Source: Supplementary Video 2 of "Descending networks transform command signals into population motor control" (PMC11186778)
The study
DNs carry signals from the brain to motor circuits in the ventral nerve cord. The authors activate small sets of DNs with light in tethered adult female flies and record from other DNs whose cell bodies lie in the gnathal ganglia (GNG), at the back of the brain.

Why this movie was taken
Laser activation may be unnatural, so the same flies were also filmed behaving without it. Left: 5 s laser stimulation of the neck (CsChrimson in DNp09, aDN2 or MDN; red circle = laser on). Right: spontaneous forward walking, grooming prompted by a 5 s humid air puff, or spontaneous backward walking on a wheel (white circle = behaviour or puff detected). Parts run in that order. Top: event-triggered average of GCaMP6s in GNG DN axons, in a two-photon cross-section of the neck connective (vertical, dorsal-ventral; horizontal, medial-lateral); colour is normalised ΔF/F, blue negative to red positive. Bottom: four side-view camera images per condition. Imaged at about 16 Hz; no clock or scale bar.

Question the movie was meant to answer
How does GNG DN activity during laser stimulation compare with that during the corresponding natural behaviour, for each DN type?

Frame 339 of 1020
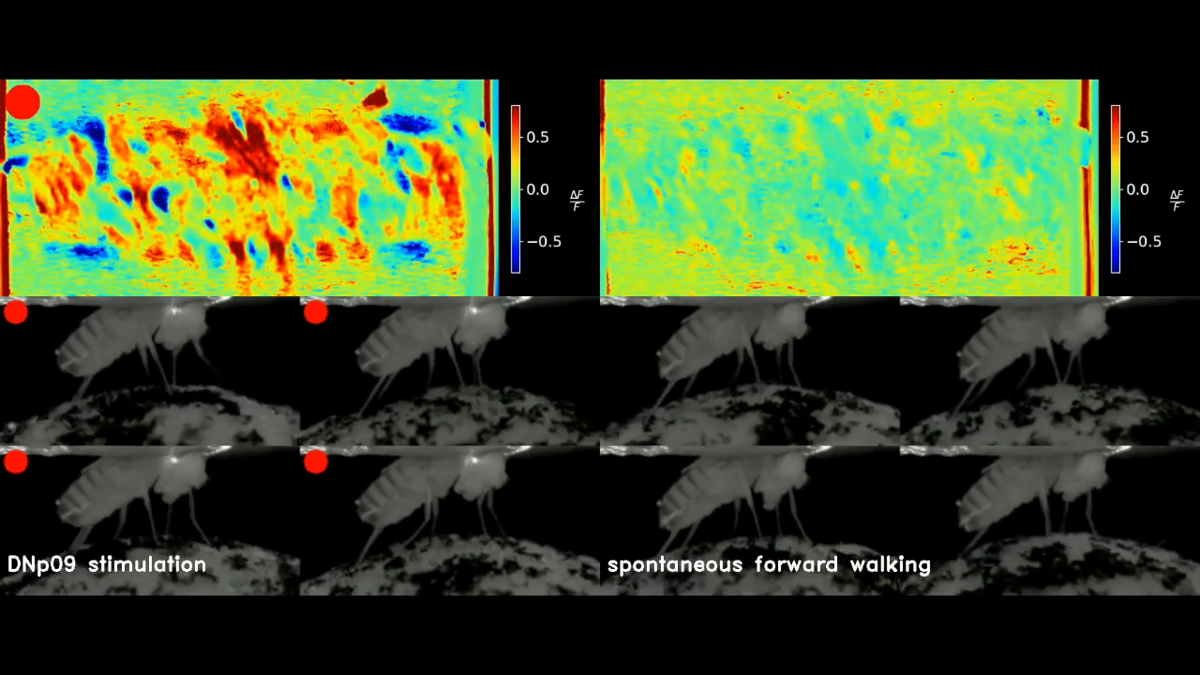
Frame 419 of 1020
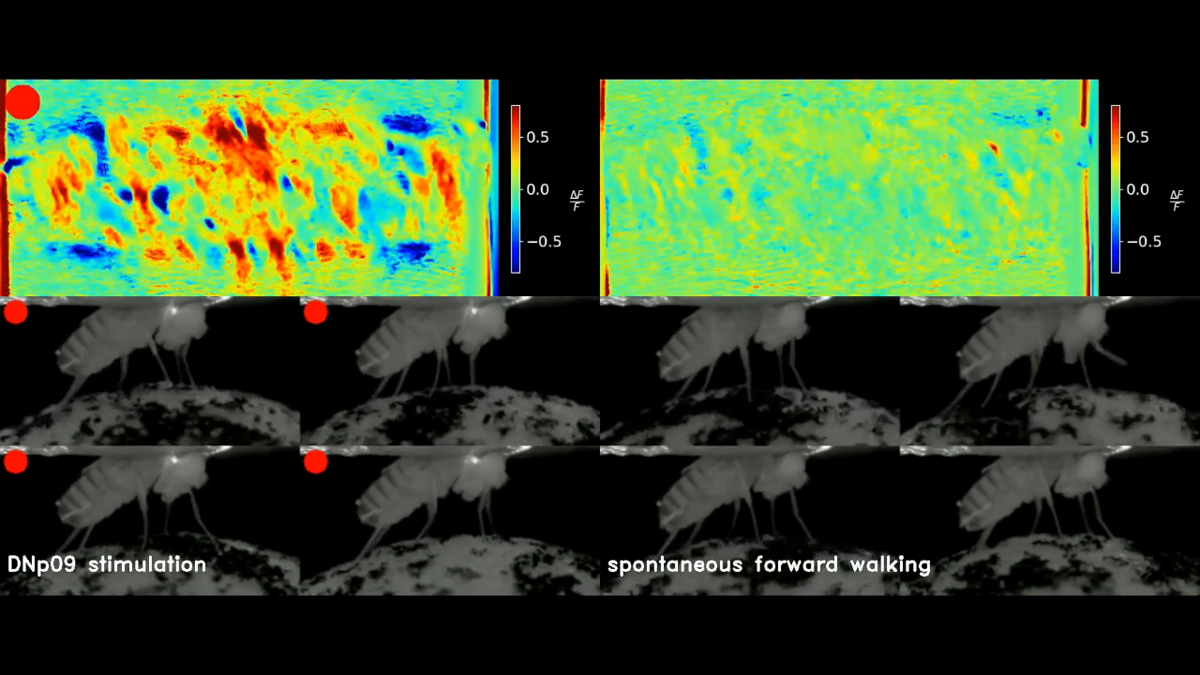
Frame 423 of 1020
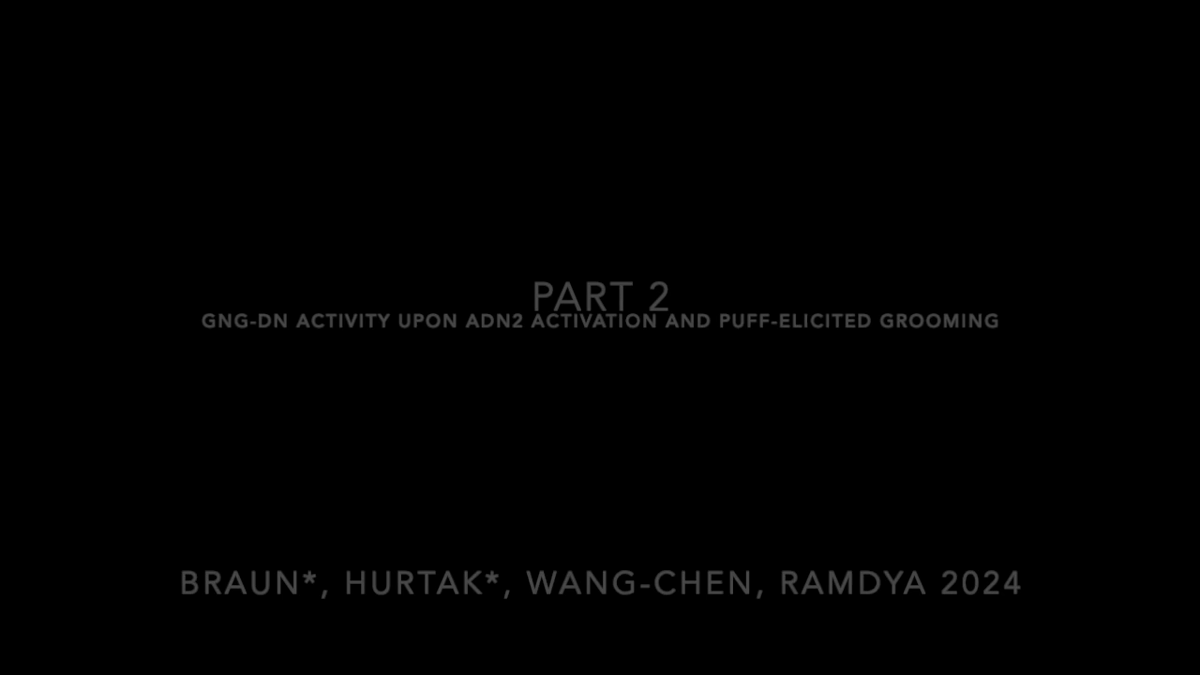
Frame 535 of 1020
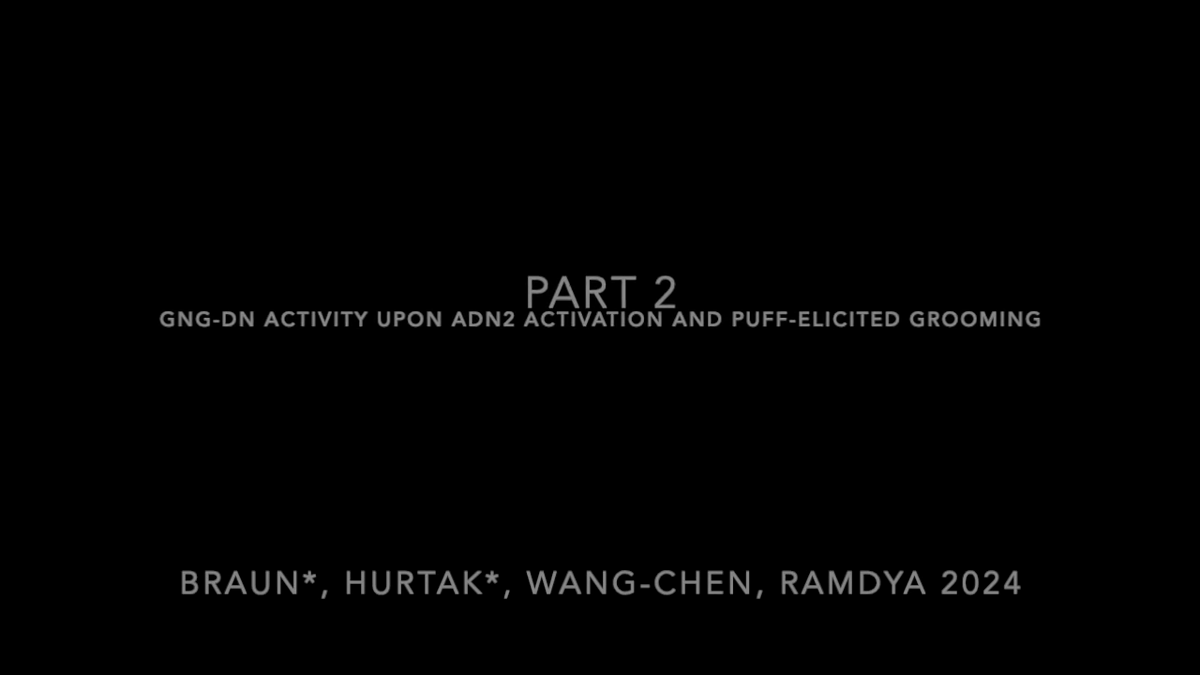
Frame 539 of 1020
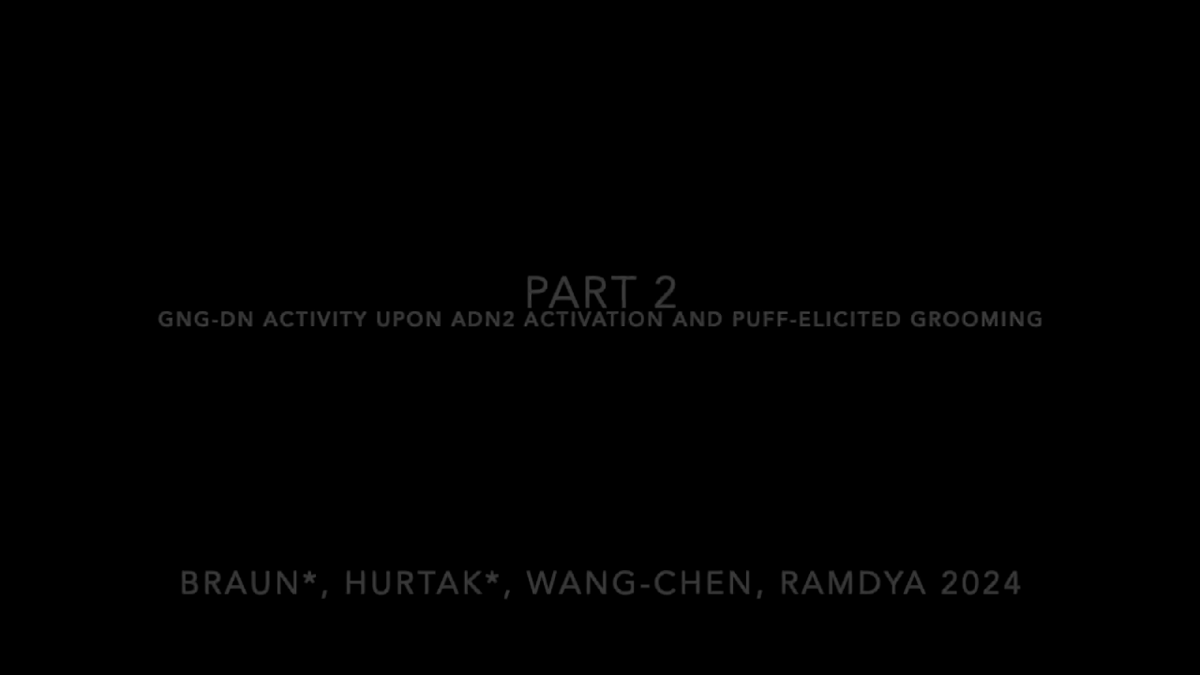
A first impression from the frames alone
A medial core of GNG DN axons holds its calcium in unlike behaviours while lateral axons fade or go negative. Seen: under DNp09 the lateral response weakens by 418-419 while the medial dorsal and ventral bundles lose least. Under aDN2 most of the map turns negative by 719, but a few medial and ventral axons stay positive. In puff trials the medial signal stays strong while lateral decreases spread. In both backward-walking maps the medial core keeps climbing to 1019. Flies are running, paused, nearly still, grooming or stepping backward at these times. Inference: medial axons may carry a sustained engagement, arousal or postural signal, and lateral axons more behaviour-specific or adapting signals. Alternatives are denser labelling and signal saturation medially, overlapping axons being averaged, or stronger motion artefact at the lateral edge.

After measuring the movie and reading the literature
Central neck nerve fibres stay active longer, sometimes
In one fly given one command signal, nerve fibres near the middle of the neck kept their activity better than those at the sides, but this was not shown for the other five recordings, and the middle fibres did not switch on when that same fly walked by itself.

The first reader saw a medial group of descending axons hold its signal through unlike behaviours while lateral ones faded, and proposed a sustained arousal, engagement or postural signal. The decisive tests, registration across flies and single-trial regression on movement or arousal, cannot be run on averaged movies. The aDN2, DNp09 and MDN parts come from different flies.

What is seen is uneven. Asked directly, whether responders nearer the midline keep more of their peak, one of six maps gives a robust yes: DNp09 (rho -0.49, both sides, surviving peak-size control and a spatial shift null). Puff loses the relation after control for peak size or with coarser peaks. aDN2 and forward walking show none. MDN and spontaneous backward walking cannot be judged, because almost every responder is still at its peak. The DNp09 result did not repeat in the other DNp09 fly, and the Video 1 aDN2 recording proved to be the same data.

Some measurements favour the first reader. Medial axons gain relative to lateral ones in five of six maps, and late signal leans medial in four. Under the spatial null no gain is significant and only DNp09's late signal is. The no-DN control leans the same way, so part may be unspecific.

The shared-core interpretation meets a strong, though imperfect, counterexample. In the same fly 33 of 40 medial peaks are positive late under DNp09 and 0 of 40 in natural forward walking; the paper shows this for ten axons in each of three flies (Extended Data Fig. 2f). Those traces were in some cases higher before onset, so baseline subtraction could hide a signal already present. In aDN2, medial peaks are as often negative as lateral ones (25 of 50, 25 of 56).

The best account is that command neurons recruit partly medial partners, as the paper reports (Fig. 2e,f), while negatives reflect lost walking activity after pre-onset subtraction, as the authors suggest. In aDN2 trials displayed movement falls from 8.95 to 0.22 as the map turns blue. That cause is inferred, not tested. Depth does not separate DNp09 and MDN cleanly here. PMC9605690 already ties encoding to position in the connective.

A small residue is the rise after spontaneous backward bouts, from 0.20 to 0.45 in 46 peaks of one fly. Selection for late positives, a slow sensor and moving legs could explain it.

Overall: a real, uneven medial bias, largely in the source paper; a behaviour-general medial core is not supported, though arousal was never measured and cannot be excluded.

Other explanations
Medial axons carry sustained arousal, engagement or posture (0.12). For: relative medial gain in 5 of 6 maps; late medial bias in the no-DN control, whose flies the authors say become aroused by laser. Against: 0 of 40 medial peaks in natural forward walking; robust late/peak gradient in 1 of 6 maps; 0 of 2 further stimulated flies; aDN2 medial 16 positive, 25 negative. Untested: arousal was never measured.

Clipping, density or overlap of bright medial axons (0.12 as main cause). For: 18% of medial puff pixels at the limit and the puff gradient vanishes after peak-size control. Against: little clipping in the four maps other than puff and DNp09; DNp09 survives peak control. Baseline brightness could not be matched.

Lateral motion or edge artefact (0.06). For: weak lateral negative in the control. Against: edge strips excluded; lateral patterns agree between MDN and backward walking (rho 0.79, 30 ROIs), which does not rule out repeatable motion.

Feedback from the moving legs (0.05). Against: DNp09 recruitment persists after VNC cut in 3 flies (ED Fig. 3). Not tested for MDN or aDN2.

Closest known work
Nearest: PMC11186778 (source; opened). Same: medial recruitment, lateral decreases, stimulated-versus-natural difference. Left as new: only the late/peak gradient in one DNp09 fly, which did not repeat in the other DNp09 fly.

PMC9605690 (opened, passages): walking DNs through the dorsal connective, head-grooming DNs mainly ventral, rest-encoding DNs medial near the giant fibres and at the lateral extremities. Same: encoding depends on position. Differs: wider DN population, no command stimulation; no persistence-by-position measure in the passages read.

PMC6197219 (opened, passages): MDN axon activity linked to backward walking. Differs: MDN itself, not GNG DNs.

PMC10076225 and PMC10168698 (abstract openings only, not opened): state signals in ascending neurons; brain-wide walking state.

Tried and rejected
Matplotlib jet lookup (colour residual about 28) replaced by each panel's colour bar (about 10). Ordinary permutation p values were too optimistic for neighbouring peaks; a horizontal shift null, left/right split and coarser peaks were added. Counting aDN2 in Video 1 as a repeat was dropped (map correlation 0.97). The late/peak null in MDN and backward walking was dropped as evidence (ceiling). My earlier claim that the positives sit at different depths was dropped, since DNp09 and MDN overlap. A climb confined to the medial core is rejected (25 of 29 lateral positives also rise), but a larger medial climb stands as a description. No duplicated frames.

